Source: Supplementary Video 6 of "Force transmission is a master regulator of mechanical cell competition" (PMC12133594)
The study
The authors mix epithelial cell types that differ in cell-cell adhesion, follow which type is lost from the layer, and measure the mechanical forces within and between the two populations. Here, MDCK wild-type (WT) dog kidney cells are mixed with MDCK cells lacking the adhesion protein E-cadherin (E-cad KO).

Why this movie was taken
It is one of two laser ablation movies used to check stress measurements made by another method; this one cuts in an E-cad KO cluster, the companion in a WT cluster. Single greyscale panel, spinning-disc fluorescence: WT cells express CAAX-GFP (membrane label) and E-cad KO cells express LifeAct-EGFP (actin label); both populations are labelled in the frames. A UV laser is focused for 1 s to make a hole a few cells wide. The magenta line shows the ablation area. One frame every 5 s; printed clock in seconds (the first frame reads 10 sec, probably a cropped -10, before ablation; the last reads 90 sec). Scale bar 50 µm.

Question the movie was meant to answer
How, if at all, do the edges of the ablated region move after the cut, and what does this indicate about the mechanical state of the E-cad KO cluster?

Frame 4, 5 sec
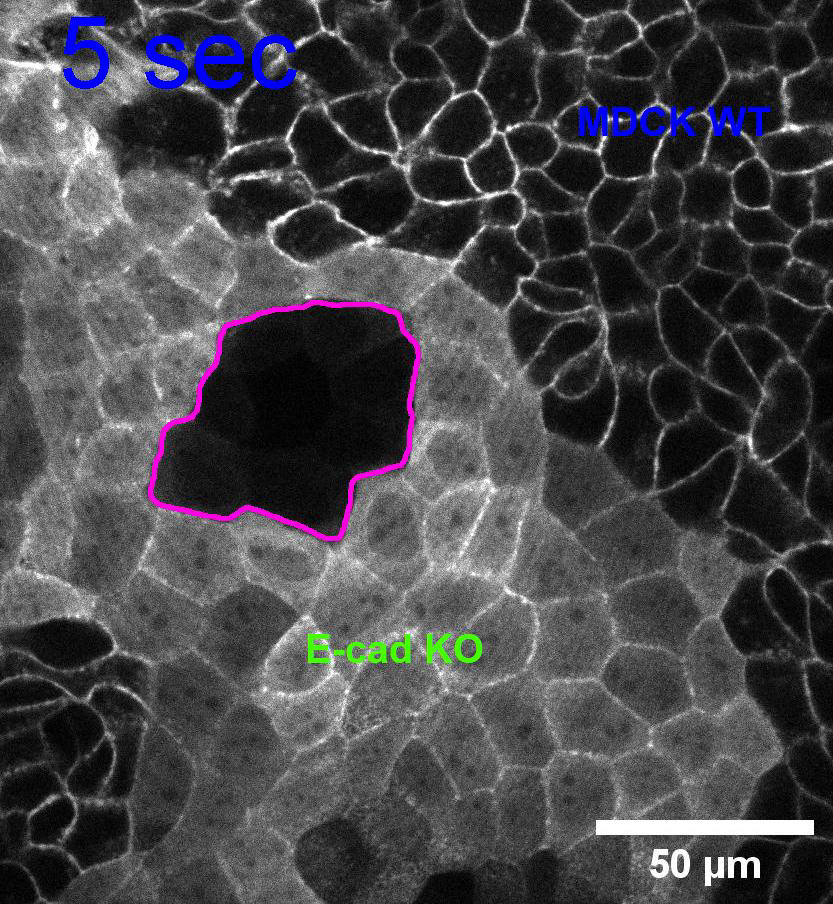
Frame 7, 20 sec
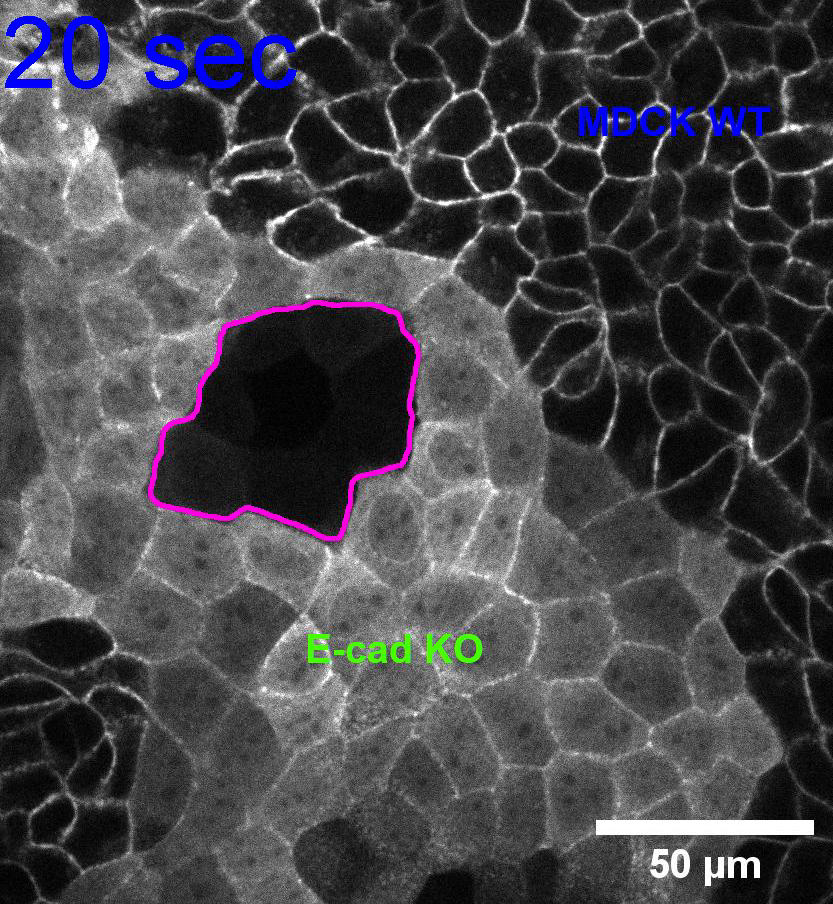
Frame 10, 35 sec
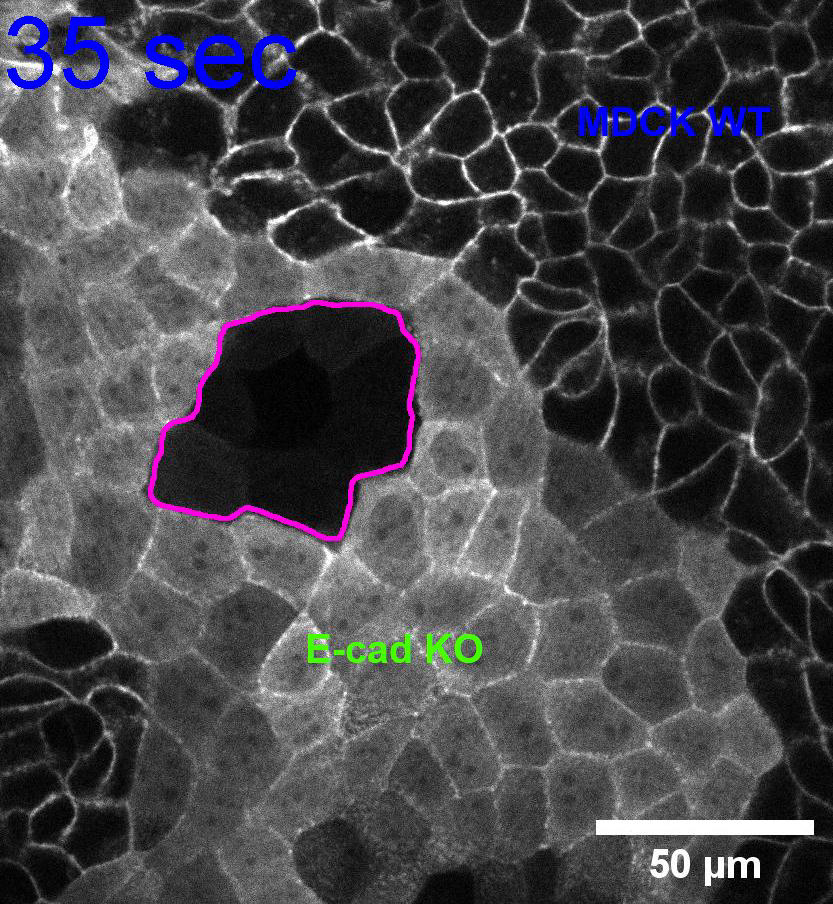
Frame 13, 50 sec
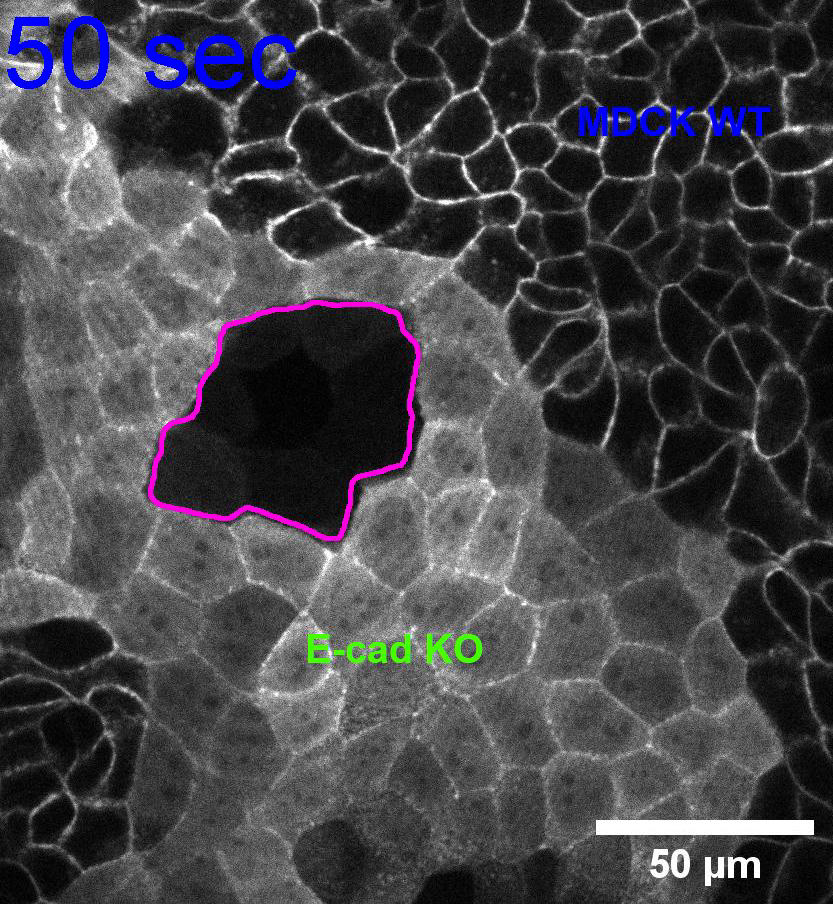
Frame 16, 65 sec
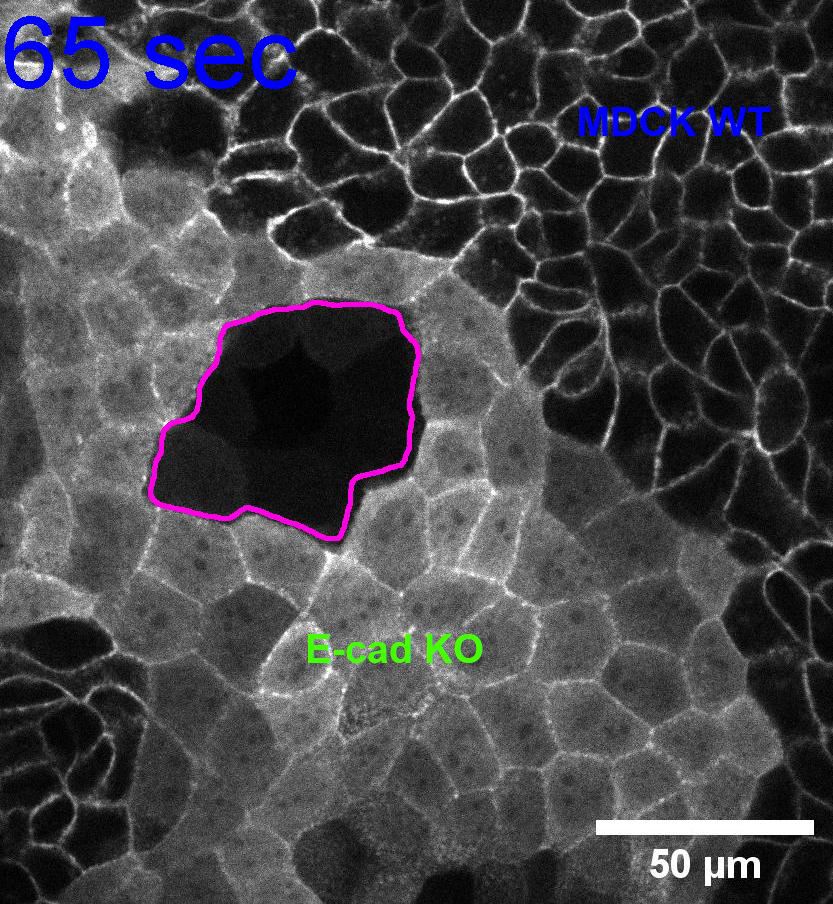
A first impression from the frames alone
Perinuclear LifeAct rise with loss of LifeAct from some borders, in only a few wound-edge KO cells. From 5 s a few bordering cells show brighter LifeAct around a darker oval nucleus while some of their borders dim. Cells on the opposite flank and in the WT-facing strip do not clearly respond, although they also border the wound. Established work (PMC5140269) links calcium, INF2 and perinuclear actin to mechanical stimulation and laser wounding. My inference is that this reset needs no E-cadherin and depends on local injury, so it could mark which survivors were nicked. The unexplained part is why neighbours along the same cut differ so sharply. Loss of reporter from the nucleus could also make part of the contrast.

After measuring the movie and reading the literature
A few wound-edge cells rapidly rearrange their actin
In one movie, 5 of 11 E-cadherin-lacking cells around a laser cut gained extra actin marker within five to ten seconds, in three of them as a halo around the nucleus, much like a known injury response, and mostly beside the cells that the laser had bleached most deeply.

Calcium, INF2 and membrane damage were not measured, and no other E-cad KO ablation movie is available, so cause and repetition are untested. What follows is one cut.

After the cut, 5 of 11 wound-edge cells gain LifeAct in their interior by 5-10 s, four clearly and one weakly; 0 of 10 second-row cells do. Ring signal rises 0.09-0.18 log2 units, against -0.04 to +0.04 elsewhere. A second measure, free of hand-drawn nuclei, agrees: 17-37% of interior pixels brighten in responders and at most 3.3% in the 16 other cells. Three responders show a ring or arc round the nucleus; the tip cell is diffuse and the weak cell shows a partial arc. The observation is confirmed, with 'perinuclear' narrowed to those three.

The nucleus does not lose label. Early border loss is greater at responder contacts (6 of 14 below -0.13, against 0 of 16), but two responder contacts did not dim and the difference is gone by 75-90 s. Two responders recover; three do not fully within the movie.

The likeliest explanation is calcium-mediated actin reset, described in LifeAct MDCK cells and triggered by laser ablation in MCF-7, where nearly all cells within 60-150 µm responded. Here it stays local. What is left as new is an apparent example without E-cadherin and its restriction to a few cells. A local height change is not excluded.

Why neighbours differ: overlap with the drawn area is a poor guide (rho 0.43, p=0.21); the tip cell had none and two silent cells had 5-6%. Signal left in the adjacent cut cell is a better one (rho -0.74, p=0.014, n=10), suggesting uneven dose or lysis. One responder and one silent cell overlap on this measure, the tip cell touches no cut cell, and the responders form one cluster.

The recoil that the movie was made to show opens only from 20 s, along three of the five responders and no silent cell. But response size does not significantly predict gap size (rho 0.41, p=0.24), two responders have no gap, and gap size follows residual signal (rho -0.75), so dose may cause both. Late detachment from bleached cells still in place is also possible. This does not overturn the paper's tension reading, which rests on 13 KO ablations.

The paper does not mention the response; Extended Data Fig. 2d skips 5-25 s, though its arrowheads mark two responders' edges. Needed: a calcium reporter, INF2 loss, a z-stack with cytoplasmic GFP, a membrane-integrity dye, and per-edge scoring across all 13 ablations. I judge it a new case of a known response.

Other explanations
1. Direct nicking by the beam edge as trigger: about 30% for some cells. For: 4 of 5 responders overlap the drawn area (2.6-6.1%). Against: D has 0 overlap, silent I has 6.2% and silent J 4.9%; response v overlap Spearman 0.43, p=0.21, n=10, so neither shown nor excluded. A membrane-integrity dye is needed.
2. Local height or focus change: about 15%. For: whole-cell signal also rises 0.03-0.09 at 5-10 s, up to 0.13 by 20-30 s in D, and D is diffuse. Against: closed rings in B and C before measurable motion. Needs a z-stack or cytoplasmic GFP.
3. Reporter leaving the nucleus: about 3%; nuclear signal rises.
4. Drift, bleaching or noise: about 2%; 16 other cells are flat by the same measure.
5. Wide ATP wave as in MCF-7: about 3%; 0 of 10 second-row cells respond. Short-range ATP or gap-junction signalling is allowed and would explain D.

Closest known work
PMC5140269 (opened) is nearest. Same: LifeAct MDCK perinuclear ring with cortical loss (shear, ionomycin), laser ablation as a trigger, spread to neighbours, reversal in minutes. Differs: laser spread was shown in MCF-7, where nearly all cells within 60-150 µm responded; here 5 of 11 edge cells and 0 of 10 in the second row do. What is left as new: an apparent example in E-cad KO MDCK cells and its local restriction; modest, and the mechanism is not shown.
PMC12868199 (opened): perinuclear actin rim in B16-F10 hours after a scratch; not acute and not laser.
PMC9616786 (abstract only): INF2 and the perinuclear actin ring.
PMC3629559 (abstract only): calcium flash after laser wounding in Drosophila.
From memory only and not found by search: calcium waves and INF2 in MDCK extrusion. No hit reported CaAR in E-cad KO cells.

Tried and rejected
Rejected: nuclear reporter loss; wide wave (0 of 10 second-row cells); late border loss as a marker (p=0.25). Not supported but not excluded: overlap with the drawn area as predictor; reset size as predictor of gap size. Not testable: repeat in Video 5. Too faint to use: apparent merging of two bleached ghosts at 11-17 grey levels. Corrected: my earlier statement that D borders the deeply bleached cells; it has no measurable contact with a cut cell. Automatic segmentation over-split cells and was merged by hand. A check failed and was rerun as a check.

